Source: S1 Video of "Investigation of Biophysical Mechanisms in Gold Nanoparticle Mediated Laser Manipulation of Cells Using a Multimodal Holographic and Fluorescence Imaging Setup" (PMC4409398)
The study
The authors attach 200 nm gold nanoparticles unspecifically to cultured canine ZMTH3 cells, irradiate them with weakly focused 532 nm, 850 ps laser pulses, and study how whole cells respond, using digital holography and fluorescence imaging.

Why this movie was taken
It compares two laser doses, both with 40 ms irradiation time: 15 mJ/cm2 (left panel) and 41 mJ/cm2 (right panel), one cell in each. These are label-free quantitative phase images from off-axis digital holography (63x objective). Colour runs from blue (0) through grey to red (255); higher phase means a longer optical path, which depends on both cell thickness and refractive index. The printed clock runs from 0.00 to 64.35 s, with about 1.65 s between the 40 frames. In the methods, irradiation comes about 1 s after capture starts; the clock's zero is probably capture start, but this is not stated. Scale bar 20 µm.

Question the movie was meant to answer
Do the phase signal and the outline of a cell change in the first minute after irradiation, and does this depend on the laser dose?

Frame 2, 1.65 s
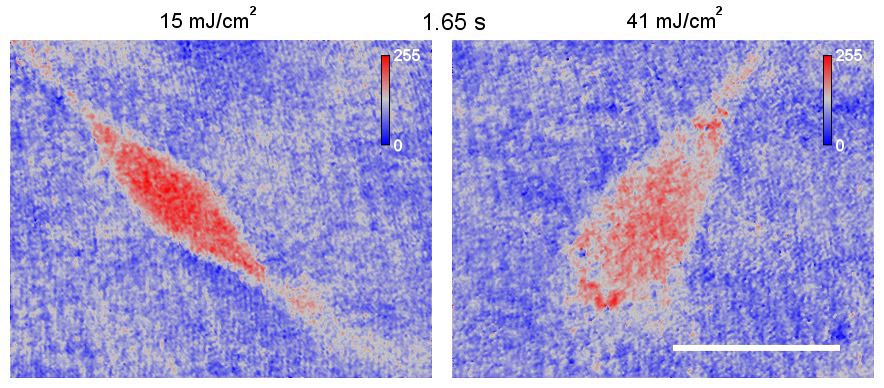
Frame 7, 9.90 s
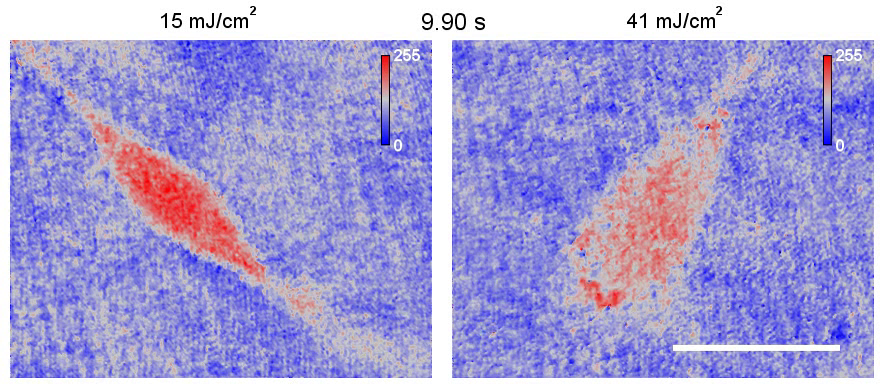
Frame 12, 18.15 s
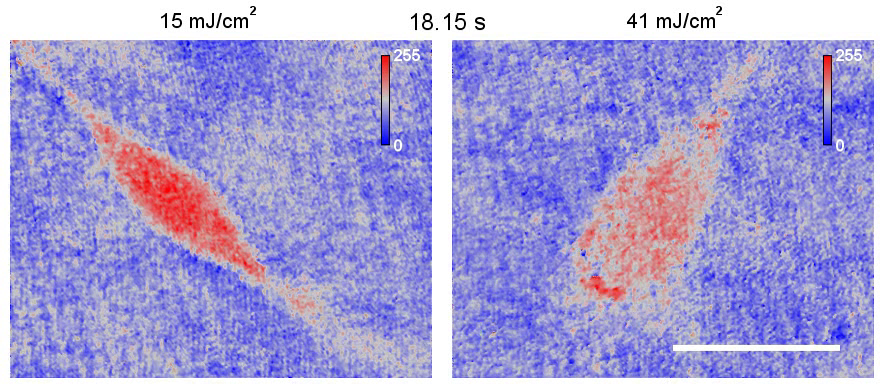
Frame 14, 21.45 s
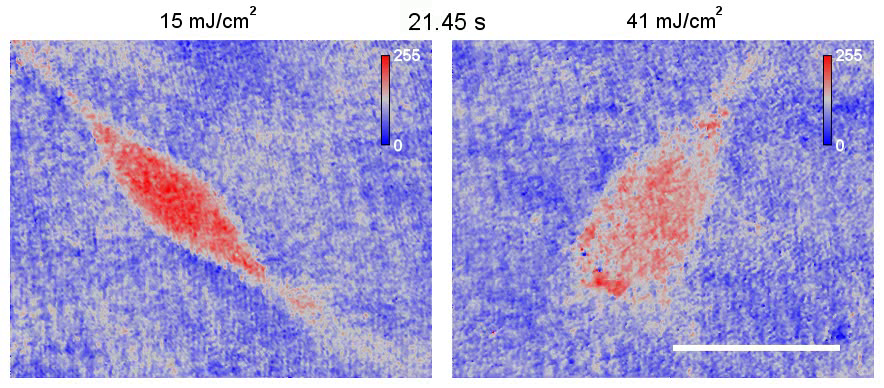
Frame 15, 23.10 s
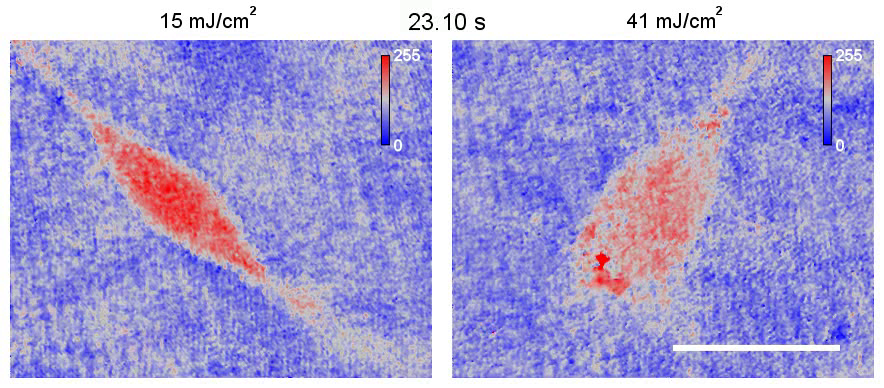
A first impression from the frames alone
The broad end contracts only after a lag of about 10 s, at near-constant speed, then stops. The frames show the clumps staying in place from 1.65 to about 9.90 s while the body is already paling. They then move toward the body along the cell's long axis at roughly 0.15 µm/s until about 26 s, and nearly stop by 29.70 s. Known from the companion data: Fluo-4 rises within a second of irradiation. Inference: if calcium is the trigger, a slow intermediate step sits between entry and movement, such as Rho/ROCK activation, cortex disassembly or adhesion release. Alternatively, the pull may be passive recoil once protein loss or adhesion failure passes a threshold. Constant speed with a fairly abrupt stop looks more like a motor-limited or tethered movement than an exponential elastic recoil.

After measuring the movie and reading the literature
Laser-hit cell pulls in one end late
In the one strongly irradiated cell shown, the body thinned at once, but one end stayed still for about 6-9 seconds before drawing in by roughly 2-4 micrometres, speeding up to a peak near 20 seconds and then slowing gradually.

What caused the movement cannot be tested here: there is one strongly irradiated cell, one pre-laser frame, and no inhibitor, actin, adhesion or calcium signal in that cell. What follows is a description of 1 of 1 cell at 41 mJ/cm2, against 1 still cell at 15 mJ/cm2.

This cell does two things on different clocks. Its body loses phase at once: the core drops by a fifth between the first two frames and keeps falling. Its broad end waits. Tracks on the dense clump stay within 0.01 µm through 4.95 s and reach 0.15 µm at 9.9 s; direct matching of separate frames agrees, with 0.0 µm at frame 4, 0.1-0.17 at frame 7 and 1.4-2.2 at frame 13. The lag after irradiation is about 6-9 s. Total travel is 2.3 µm by chained tracking, about 3.1 by direct matching at frame 25, and 2.7-3.8 by the rear edge, so absolute speeds are uncertain.

The first reader's 'near-constant speed, then stops' does not hold. Speed climbs to a peak near 20 s and then declines, and the edge creeps until about 40-45 s. A sigmoid fits better than a constant-speed ramp; an exponential starting at irradiation fits worst. Simple immediate recoil is therefore unlikely, but the argument for a motor-limited or tethered pull is lost.

The retraction is confined to the broad end. At the main threshold 4 of 36 rays, all adjacent, move inward by more than 1 µm in the middle interval. Against a whole-cell contraction, 3 of 36 move outward by more than 1 µm and much of the upper-left flank spreads slightly. The same code gives 1 of 35 inward and none outward in the weak-dose cell. Patches in frames 15 and 17 look like unwrapping errors, so brightness in the clump is not evidence of density.

Calcium at this dose peaks in 2-3 s in other cells, leaving room for a slow contractile step. Adhesion failure in a cell that is probably dying fits as well, and outflow may add to it. The S-shape does not choose between them.

The paper shows the cell in three stills and areas at 30 and 60 s, without edge timing. Delayed contraction after a laser calcium rise is known in osteoblasts (PMC2324012). What remains new is the seconds-scale course in one cell. The other two movies could not test it. Edge tracking in the authors' 33 frame-per-second holograms would.

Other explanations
1. Calcium-triggered contraction through a slow step (first reader), 0.30. For: Fluo-4 at 41 mJ/40 ms peaks by about 2-3 s in other cells, before the edge moves; optogenetic Rho contraction is fitted with sigmoid stress (PMC9989885). Against: calcium not measured in this cell; Rho activation centres there are 50-80 s, against a movement midpoint of about 20 s here; outward flank movement.
2. Progressive adhesion release or passive recoil, 0.40. For: high-dose killing; gradual peeling also gives a sigmoid. Against: a one-step delayed exponential fits worse (AICc -193 vs -245). No adhesion marker. The S-shape cannot separate 1 from 2; 'constant speed and abrupt stop', the first reader's argument for a motor or tether, is absent.
3. Deflation or flattening by outflow, 0.15. For: phase keeps falling all through the movie; upper-left outline spreads. Against: the largest drop precedes the movement and only 4 of 36 rays retract, all together.
4. Artefact, 0.10. For: unwrapping flips beside the clump, chained and direct tracks differ, compression border. Against: rear edge, direct matches and kymograph agree on a still phase then movement; the 15 mJ cell is still under the same code.
5. Spontaneous retraction, 0.05. One pre-laser frame cannot exclude it. Against: stillness for about 5 s before a 2 µm or greater movement.

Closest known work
Nearest: PMC2324012 (opened). Femtosecond laser on osteoblasts gives an instant calcium rise, then contraction of the target cell as calcium returns to rest in nearly all cells (n = 11). Same: laser hit and delayed contraction. Different: focused laser without gold, monolayer, maps at 20 and 140 s. Left as new: only the seconds-scale edge course in one gold-nanoparticle perforated cell.
PMC9989885 (opened at passages): optogenetic Rho contraction modelled with double-sigmoid stress; no damage, centres 50-80 s.
PMC5832802 (opened at passages): cites earlier neurite retraction and body shrinkage after sonoporation; no edge kinetics in the passages read.
PMC8942371 (abstract only): RhoA-GTP precedes retractions; no laser damage.

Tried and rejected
Area-threshold centroid in a fixed box failed when the clump left the box. The left-clump template stuck at 0.3 µm while the adjacent edge moved 2.7 µm; it and one direct match to frame 37 (1.54 against 3.3 µm) are discordant and reported. Global drift, saturation and key-frame jumps were tested and do not explain the movement. Constant-speed ramp and immediate exponential were rejected by fit; AICc is descriptive because successive frames are correlated. Whole-cell contraction was rejected because part of the outline moves outward. Clump integrated mass was not interpreted because of unwrapping flips. S2 edge tracking was unusable because brightness changes move the measured edge; S3 sampling is too coarse.

